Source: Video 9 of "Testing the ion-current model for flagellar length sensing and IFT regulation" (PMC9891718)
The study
The authors measure and manipulate calcium inside the flagella of the green alga Chlamydomonas reinhardtii, and quantify intraflagellar transport (IFT), the movement of protein trains from the flagellar base to the tip and back, to test a model in which calcium entry reports flagellar length.

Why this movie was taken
It is the example of two-channel imaging of calcium and IFT in the same living flagella. The cells are pf2 ift54 double mutants expressing DRC4-GCaMP, a calcium sensor anchored along the axoneme (green, brighter when calcium rises), and mScarlet-IFT54, a label on IFT trains (magenta). Live flagella were imaged by TIRF microscopy during regrowth after pH-shock amputation, on poly-lysine-coated glass under agarose, which limits gliding. It is a single merged panel. Some mScarlet signal leaks weakly into the green channel. Taken at 10 frames per second, played in real time; no clock is printed. Scale bar 5 µm.

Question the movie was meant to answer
How do the calcium signal and the IFT trains behave over time in the same flagellum, and is there any relation between them?

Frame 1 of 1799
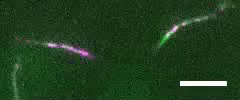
Each Chlamydomonas flagellum is a microtubule axoneme wrapped in membrane and built without ribosomes, so its tubulin and other parts must come from the cell body. Kinesin-2 carries IFT trains, many loaded with cargo, to the tip, and dynein-1b brings them back. In earlier work, trains entering short, regrowing flagella were larger than those entering full-length ones, so the cell must somehow sense length. The ion-current model proposes that a longer flagellum, with more calcium channels, admits more calcium, which then restrains IFT injection. Axoneme-anchored DRC4-GCaMP and mScarlet-IFT54 let both sides of that proposal be followed in one flagellum.

Here two regrowing flagella lie against the glass, with roughly 8–10 µm visible in each, and part of a third enters at the edge. IFT54 is concentrated in discrete patches along the shafts, as expected for trains, and is heaviest near the inner end of the left flagellum. The right flagellum has strong GCaMP signal, with little IFT54, in a short stretch near its inner end, so bleed-through cannot readily explain it; calcium is probably raised locally there. The two inner ends may be bases flanking one unseen cell body, but polarity, train direction and calcium dynamics need later frames.

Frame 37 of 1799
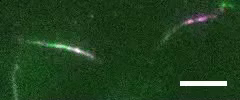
Calcium here is local and brief. In the right-hand flagellum, GCaMP at the inner end fades within about 1–2 s while a large IFT54 patch moves steadily outward, covering about 3 µm in 3.6 s. This slow but directed travel fits an anterograde train if the inner end is the base, though polarity remains unproven. The train shows no obvious change of speed as calcium falls behind it.

In the other flagellum, one IFT54 patch stays put for over 2 s while the heavier one creeps toward it, suggesting stalled or adhesion-held trains. The stationary patch then loosens as GCaMP first appears between the two, and by now GCaMP is raised along most of the shaft. In adhering Chlamydomonas flagella, earlier work linked calcium spikes to removal of paused IFT accumulations. This could be such a release, but strong GCaMP can mask IFT54 in the merge, and one coincidence cannot show cause. The two flagella spike at different times, so calcium is controlled separately in each.

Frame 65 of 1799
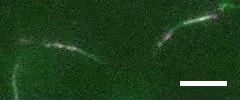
The left flagellum clears both its calcium and its stalled IFT54. As GCaMP peaks, material from the outer stationary patch runs inward at about 2 µm/s, twice as fast as any outward train so far, so dynein-1b is probably carrying it back. The heavy inner patch had crept at about 0.3 µm/s; it speeds up within 1–2 s of the calcium rise and is soon moving outward at close to 0.9 µm/s, with a second patch behind it. Meanwhile GCaMP shrinks to an outer stretch and is nearly gone by 2.8 s, probably through pumps and exchangers. Both stalls loosening so soon fits earlier evidence that calcium regulates how IFT couples to adhesive membrane proteins (PMC8318260), though one coincidence cannot show cause.

In the right flagellum, the large IFT54 load reaches the outer shaft and stays there, probably held by adhesion or turning around at a nearby tip. GCaMP then rises across that stretch within about 0.5 s. Bleed-through is unlikely, because IFT54 is not increasing there. A compact IFT54 spot then appears nearer the inner end, probably a new train. Outward travel in both flagella strengthens the view that their inner ends are bases.

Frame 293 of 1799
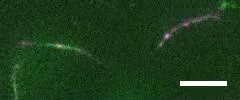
The left flagellum fires calcium rhythmically. GCaMP rises and largely clears seven times in about 23 s, roughly every 3 s, each pulse lasting about 1–2 s and strongest mid-shaft. Channels that reopen after a fixed recovery, perhaps under adhesion strain, could set this pace. Any length readout would need to average such bursts over time. Outward trains cross the pulsing shaft at about 1 µm/s and no heavy stationary load builds. IFT54 also leaves the outer end and runs inward about 5 µm in 2.7 s, nearly 2 µm/s. Fast inward runs against slower outward trains mark that end as the tip.

The right flagellum keeps GCaMP low apart from one brief rise near its outer end, about 15 s in. Several trains enter one behind another just after its earlier spike and converge in the outer half as a heavy load, which moves on and thins within about 5 s. Later trains slow in the same region and spread in turn. So large loads form and disperse here at low calcium, probably through local drag followed by onward travel or turnaround, and even the heaviest leaks little into the calcium channel.

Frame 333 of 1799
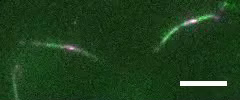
The right flagellum is sending a series of IFT trains outward while its calcium is low, and calcium then fires along most of its length. An IFT54 spot near the inner end travels about 3 µm in 4 s, and at least one more follows roughly 1 µm behind. Successive outward spots strengthen the case that this end is the base and favor new injection over simple redistribution. The leading train brightens mid-shaft as an outer patch disappears, probably by meeting returning material. GCaMP stays low until about 3.5 s, then rises on both sides of this train within 0.7 s. The load was already bright before that, so bleed-through cannot explain the spike; near-simultaneous channel opening along the membrane probably does.

The left flagellum fires once more, then clears within about 2 s. A train comes into view near its inner end while calcium is still high, moves outward at about 1 µm/s, and becomes a heavy patch as faint inward-moving material meets it. This train was therefore already in the shaft during the spike, so its entry did not wait for calcium to fall.

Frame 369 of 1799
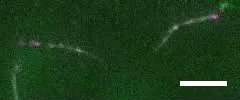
IFT keeps running through the calcium spike. In the right flagellum, GCaMP strengthens further near the inner end, and at about its peak a bright IFT54 spot appears there. This train then travels outward about 2 µm in 2.4 s. It moves at 0.8–1 µm/s both while calcium is high and as GCaMP fades. The heavy mid-shaft load also advances during the spike, then gathers near the outer end, where trains probably pause or turn around. Elevated calcium therefore does not simply stall kinesin-2.

In the left flagellum, residual calcium clears early, and its heavy patch covers nearly 4 µm in 3.6 s, only slightly faster.

Both flagella have now shown a train coming into view at high calcium, so low calcium is not needed for a train to appear. If the true base lies 1–2 µm beyond the visible stretch, however, the new train could have been injected before the spike. The proposed feedback may also act more slowly, on train assembly at the base.

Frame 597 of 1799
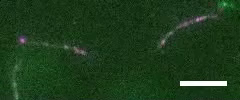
Both long flagella fire brief, modest calcium spikes early in this stretch, then fall quiet while IFT continues. In the right flagellum, GCaMP rises in the inner shaft about 2 s in and again along most of the shaft about 12 s in, each for 1–2 s. The left flagellum rises mid-shaft at about 4.5 s and clears over some 2–3 s.

In the left flagellum, the heavy patch reaches the outer end within about 1 s and remains there as a compact spot, which fits delivery to the tip. Further trains arrive at low calcium, one covering 5.6 µm in 6 s. The tip pool persists through the spike.

In the right flagellum, a heavy train slows in the outer half near the first spike and spreads over the next 2 s. A new load comes into view near the inner end as that spike fades and covers 5.5 µm in 6 s. Another outer load is breaking up as the second spike passes, and some IFT54 then moves inward. Both clearings accompany spikes, so calcium-assisted release remains plausible, but ordinary turnaround could look the same. IFT54 appears near the inner end again at the close, well after calcium fell, so entry needs no recent spike.

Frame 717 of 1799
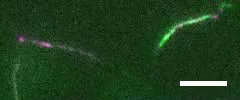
The right flagellum loads IFT trains during another 11 s of low calcium, then fires a spike along nearly its whole visible shaft. One IFT54 train leaves the inner end and covers the middle shaft at 0.7–1 µm/s. Another load appears at the inner end about 8 s after the first and brightens there before GCaMP rises, so the spike did not trigger its entry. Within the last second calcium then floods the shaft, while a small IFT54 spot lies about 1.5 µm farther out, the same load still moving. The same stretch carried bright IFT54 with little GCaMP just before, which rules out bleed-through as the cause. The shaft also bends more sharply as calcium rises, so strain on its adhesions may have opened channels, or the bend may be a response.

The left flagellum stays quiet, yet trains repeatedly move outward at roughly 1 µm/s and IFT54 keeps collecting at the outer end. In the later part, a second patch begins to settle on the shaft more than 2 µm short of that tip pool, probably trains held by adhesion. This supports independent calcium control in each flagellum and IFT that needs no spike.

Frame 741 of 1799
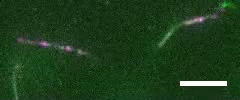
The right flagellum clears its calcium while its IFT train keeps moving. GCaMP stays strong along most of the shaft for almost 1 s, then fades over about 1.5 s in both the inner and outer stretches, as expected if channels close and pumps along the membrane export calcium. Meanwhile the IFT54 train near the bend travels about 2.3 µm in 2.4 s, with no clear change of pace between high and falling calcium, so kinesin-2 transport again tolerates a spike. More IFT54 trails behind it. The bend persists after calcium falls, so bending alone does not hold calcium high, though the onset of strain could still trigger entry.

The calcium-quiet left flagellum sends a train outward from its inner part at about 1 µm/s, with another behind it, while its outer heavy patch only creeps. Similar speeds in spiking and quiet flagella argue against short-term calcium control of motor speed; injection remains untested.

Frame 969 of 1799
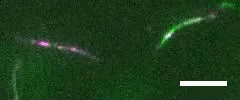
The right flagellum fires a long calcium burst: about seven GCaMP rises in the first 16 s, 1–2 s each and often without full recovery between them, then some 6 s of low calcium and a fresh spike at the end. Its bend has relaxed into a persistent curve, and sustained strain on adhesions may keep reopening channels, though that is a guess.

IFT runs both ways through this burst. Trains come into view and move outward at about 1 µm/s, and IFT54 gathers in the outer shaft by 11 s. During the last strong rise this material runs inward about 4.5 µm in 3 s, passing an outgoing load on the way. That speed, 1.6 µm/s, fits dynein-1b carrying a large return from the tip region. IFT54 is then thin along the whole shaft by the closing seconds, so this clearance explains the loss better than reduced injection alone. A new compact spot comes into view about 1 s before the closing spike, while calcium is low.

The left flagellum stays calcium-quiet. Its outer IFT54 patch stays fixed and grows as trains reach it. This contrast fits calcium helping to clear paused trains. The steady bright segment beyond the right shaft probably belongs to another flagellum.

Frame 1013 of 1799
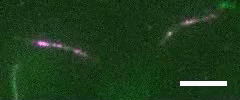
The right flagellum ends one calcium spike while an IFT train crosses it without pause. GCaMP stays high for about 0.7 s, then falls over the next 1–2 s, lingering longest toward the inner end, where calcium removal may be slower. A compact IFT54 load was already in this inner part when calcium rose. It covers about 3.9 µm in 3.9 s, averaging 1 µm/s through the peak and decline, then seems to weaken or spread in the outer shaft. A new spot appears near the inner end only after GCaMP has largely fallen and moves outward. These two trains come into view on either side of the spike, so neither needs calcium to be high.

The calcium-quiet left flagellum sends outward trains past mid-shaft about every 2 s, at 0.9–1.2 µm/s. The first reaches the heavy outer patch, which lengthens and then compacts without advancing. Arriving trains apparently feed this accumulation, or pass through it; I cannot tell which. The patch is thus better read as a stationary site with continuing supply than as one slow train, and low calcium does not prevent that supply.

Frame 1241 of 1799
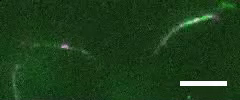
The long-quiet left flagellum fires calcium, and its stalled IFT54 lets go. GCaMP rises along most of the shaft about 2 s in and clears within about 2 s. The heavy patch, fixed while trains fed it, is gone within about 2 s of the rise. Much of it runs inward 4.6 µm in 2.4 s, at 1.9 µm/s, which fits dynein-1b carrying freed material home; some continues outward. The patch had begun to shift and spread up to 1 s before GCaMP visibly rose, so calcium may complete a release that something else, perhaps strain, starts. Calcium is known to regulate how IFT couples to adhesive membrane proteins (PMC8318260). The stall lay more than 2 µm inside the tip, where a small separate pool reforms.

Three more spikes follow, 4–6 s apart. Outward trains keep crossing the left shaft and no heavy patch rebuilds there.

The right flagellum carries heavy IFT54 loads during about 23 s of low calcium. One covers 4.7 µm in 4.5 s. GCaMP then rises at the end, strongest in the outer half. The stalled load's release with the spike is the clearest calcium–IFT link so far, but it remains one coincidence in timing.

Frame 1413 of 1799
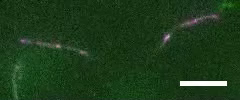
The right flagellum fires a second strong calcium spike midway through this stretch, and IFT continues on both sides of it. The first, outer-weighted spike clears within about 2–3 s. One train then lingers in the inner third at roughly 0.4 µm/s for over 3 s before resuming about 1 µm/s, all at low calcium, so a slowed train can recover without a spike. About 9 s in, GCaMP floods the whole shaft within 0.6 s and falls after about 2 s. That train is in the outer shaft by then, and a new one has already come into view near the inner end. The shaft bends more sharply during this spike, keeping alive a link between calcium and strain, though not its direction. Heavy IFT54 then builds in the outer half within 2–3 s of the spike and disperses over the following seconds at low calcium, as another load appears near the inner end. A spike therefore does not prevent an accumulation, and one can clear without it.

In the calcium-quiet left flagellum, a train runs 6.4 µm to the outer end at 1.0 µm/s, and IFT54 then persists there for over 11 s while more trains occupy the shaft. This terminal pool fits trains pausing and being remodelled at the tip.

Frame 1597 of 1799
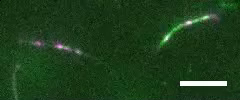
The right flagellum keeps loading IFT trains through about 18 s of low calcium, then spikes along most of its shaft. IFT54 repeatedly comes into view near the inner end and is later seen farther out, one train covering about 2.9 µm in 3.1 s, so repeated entry appears to need no preceding spike. GCaMP then rises within the last half second on both sides of a mid-shaft load already in place. A bright inner IFT54 spot is visible about 1 s before that rise, so the spike did not start it. The outermost IFT54 lies beyond the strong GCaMP, perhaps because little axonemal sensor reaches the tip.

The left flagellum shows no strong calcium rise while its outer IFT54 pool dims. Late in the interval, part of it moves inward from the tip and parks about 2 µm inside it. Another patch has settled farther in, where an outgoing train met inward-moving material. In gliding flagella, pausing retrograde trains bind the surface through membrane glycoproteins and start gliding (PMC3679542); similar adhesion may hold these patches. The tip pool thus shrinks without a spike, yet shaft stalls form at low calcium.

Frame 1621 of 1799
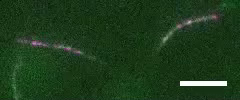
The right flagellum ends its spike while one IFT train travels through it and another load stays stalled. GCaMP remains high for about 1.6 s, then falls within 0.8 s, first in the outer shaft and last toward the inner end. Through both phases the inner IFT54 train moves outward at a steady 0.8 µm/s or so, while the mid-shaft load about 1 µm ahead does not shift. That load is probably paused through adhesion to the glass, and this spike did not free it within the 2.4 s seen. High calcium neither halts a moving train nor promptly releases every stalled one.

The shaft kinks more at high calcium and remains bent as GCaMP falls, as in its earlier strong spikes. A large calcium rise and a change of adhesion may thus go together, but cause and effect cannot be separated here.

The calcium-quiet left flagellum carries its heavy train about 2.6 µm outward, at roughly 1.1 µm/s, with IFT54 following. It runs through the positions of both parked patches without stopping, while faint stationary IFT54 remains there. A stall therefore does not block the track for other trains.

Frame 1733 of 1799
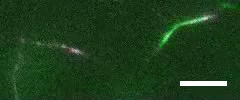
The right flagellum fires three calcium spikes, about 4 and 3 s apart, and one IFT train travels through them. Before the first, a trailing train meets the paused mid-shaft load, giving a heavy compact IFT54 patch. That patch has spread through the outer half within 2 s, at least 0.6 s before GCaMP rises. The load therefore begins loosening before the spike, and IFT54 then thins there as calcium rises, some probably returning inward. A spot near the inner end at high calcium then moves outward at about 0.9 µm/s, through two troughs and into the third spike. Its run again argues that calcium does not gate movement.

In the left flagellum, the heavy train reaches the outer end at about 1 µm/s. Just after it arrives, GCaMP rises strongly along the shaft for about 2 s. The two patches parked on the shaft disappear within 1–2 s, and IFT54 runs inward 2.9 µm in 1.5 s, nearly 2 µm/s, as dynein-1b would carry freed material. The tip spot fades slowly over about 9 s. IFT54 is sparse afterward, and a heavy inner load then appears at low calcium but barely advances. So a long stall in this flagellum again lets go with a spike, while the right load began without one.

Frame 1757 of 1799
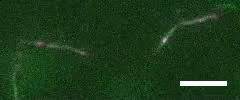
The right flagellum clears its third spike, first from the outer shaft and last near the inner end, as in its last isolated spike. GCaMP stays high along most of the shaft for about 0.8 s, then falls almost to baseline over the next 1.2 s. Calcium export probably outpaces entry outside first, while inner channels may close later. One IFT54 load just beyond the bend travels about 1.7 µm outward in 1.6 s, starting at high calcium and keeping roughly 1 µm/s as it falls.

A compact IFT54 spot becomes clear near the inner end as GCaMP fades, moving outward at about 0.9 µm/s. Its track apparently begins while GCaMP is still raised, so falling calcium probably did not admit it, though strong GCaMP partly hides its start.

In the calcium-quiet left flagellum, the hesitant load separates into two patches. The leading one pauses briefly, then moves outward at about 1 µm/s; the trailing one thins, and IFT54 reappears near the inner end. Stalled material can therefore resume without a visible spike.

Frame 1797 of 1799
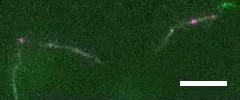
Both flagella finish with IFT running at low calcium. The right flagellum's compact inner spot continues outward, supporting my reading of it as an anterograde train. It averages about 0.9 µm/s, with one brief slowing to roughly half that before the bend, then passes the bend at about 1 µm/s, while the last inner GCaMP fades. A second probable train follows about 2.5 µm behind, with its own brief hesitation. Local drag may explain the slowing; no calcium rise accompanies it.

In the left flagellum, one probable train covers about 2.6 µm in 2 s, with more material behind. An IFT54 spot then appears at the outer end, probably delivered by the patch that faded ahead. IFT54 sharpens abruptly in both flagella within a second, so image processing may contribute, and train growth cannot be inferred.

Across this movie, calcium spikes show no shared timing between flagella, and moving trains run with or without them. The left flagellum's long-lasting stalled patches, in contrast, went each time with a spike. Slower calcium control of injection remains possible.

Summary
Chlamydomonas flagella grow by importing parts on IFT trains, and the ion-current model proposes that calcium entry reports length and restrains train injection. Over 180 s, two regrowing flagella of similar visible length ran IFT almost continuously. Outward trains moved at about 0.8–1.1 µm/s and inward runs at 1.6–2 µm/s, so the inner ends are very probably bases. GCaMP spikes usually rose within about 0.6 s and lasted 1–2.5 s, probably through brief channel opening and then calcium export. Similar pulses occur in this study's movie of the sensor alone, and fluctuation is about fourfold smaller in its EGTA movie, so bleed-through cannot explain them.

Calcium followed separate schedules. The left flagellum pulsed about every 3 s until 32 s, fired at 41 s, was quiet for almost 60 s, then fired at 103, 110, 116, 119 and 164 s. The right one fired at 0, 5, 33, 39 and 49 s, in a burst from 71 to 90 s, then at 97, 124, 133, 159, 166, 170 and 173 s. Their signals were not correlated. Both flagella finished with IFT at low calcium.

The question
Partly. Calcium is episodic, whereas IFT is nearly continuous but uneven. Trains kept their speed through spikes (frames 333–369, 717–741, 969–1013 and 1597–1621), so high calcium does not stop transport. Trains came into view both at high and at low calcium, and the left flagellum's traffic was similar, roughly 14–18 trains per minute, in pulsing and quiet periods up to 163 s.

One relation does appear. In the left flagellum, heavy stationary IFT54 lasted on the shaft only while calcium was low, and in all three cases it disappeared within about 1–2 s of a spike, with a fast inward run (frames 37–65, 1013–1241 and 1621–1733). This fits calcium regulating how IFT couples to adhesive membrane proteins (PMC8318260). It is not a strict rule: one left patch began to shift before GCaMP rose, and in the right flagellum a stalled load survived a spike and loosened before the next.

The movie cannot exclude slower or weak control of injection: the true base is out of view, strong GCaMP can hide IFT54, and train size was not quantified. With two similar-length flagella, it also cannot test whether calcium rises with length.

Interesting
1. Stalled IFT54 released with spikes often leaves inward at nearly 2 µm/s, as if dynein-1b takes over freed material (frames 37–65, 1013–1241 and 1621–1733). I am confident of the runs, less of the cause, with only three cases. Triggering calcium entry during a stall, with and without EGTA, would test it.

2. The largest right-flagellum spikes, at 33, 71, 133 and 159 s, came with a quick change of shaft shape, and the left shaft shifted with its 3 and 103 s spikes. Calcium may loosen adhesion, or strain may open channels. Confidence is moderate, as many smaller spikes show no such change. Imaging an adhesion protein with calcium would give the order.

3. Each flagellum alternates between bursts and quiet spells on its own, as calcium-dye work also found for individual flagella (PMC3555763). Local channel state or contact could set this. I am confident they differ, but unsure they share a cell. Longer recordings of identified sister flagella, with channel mutants, would test it. Calcium often, but not always, cleared last toward the inner end, by up to about 1 s.

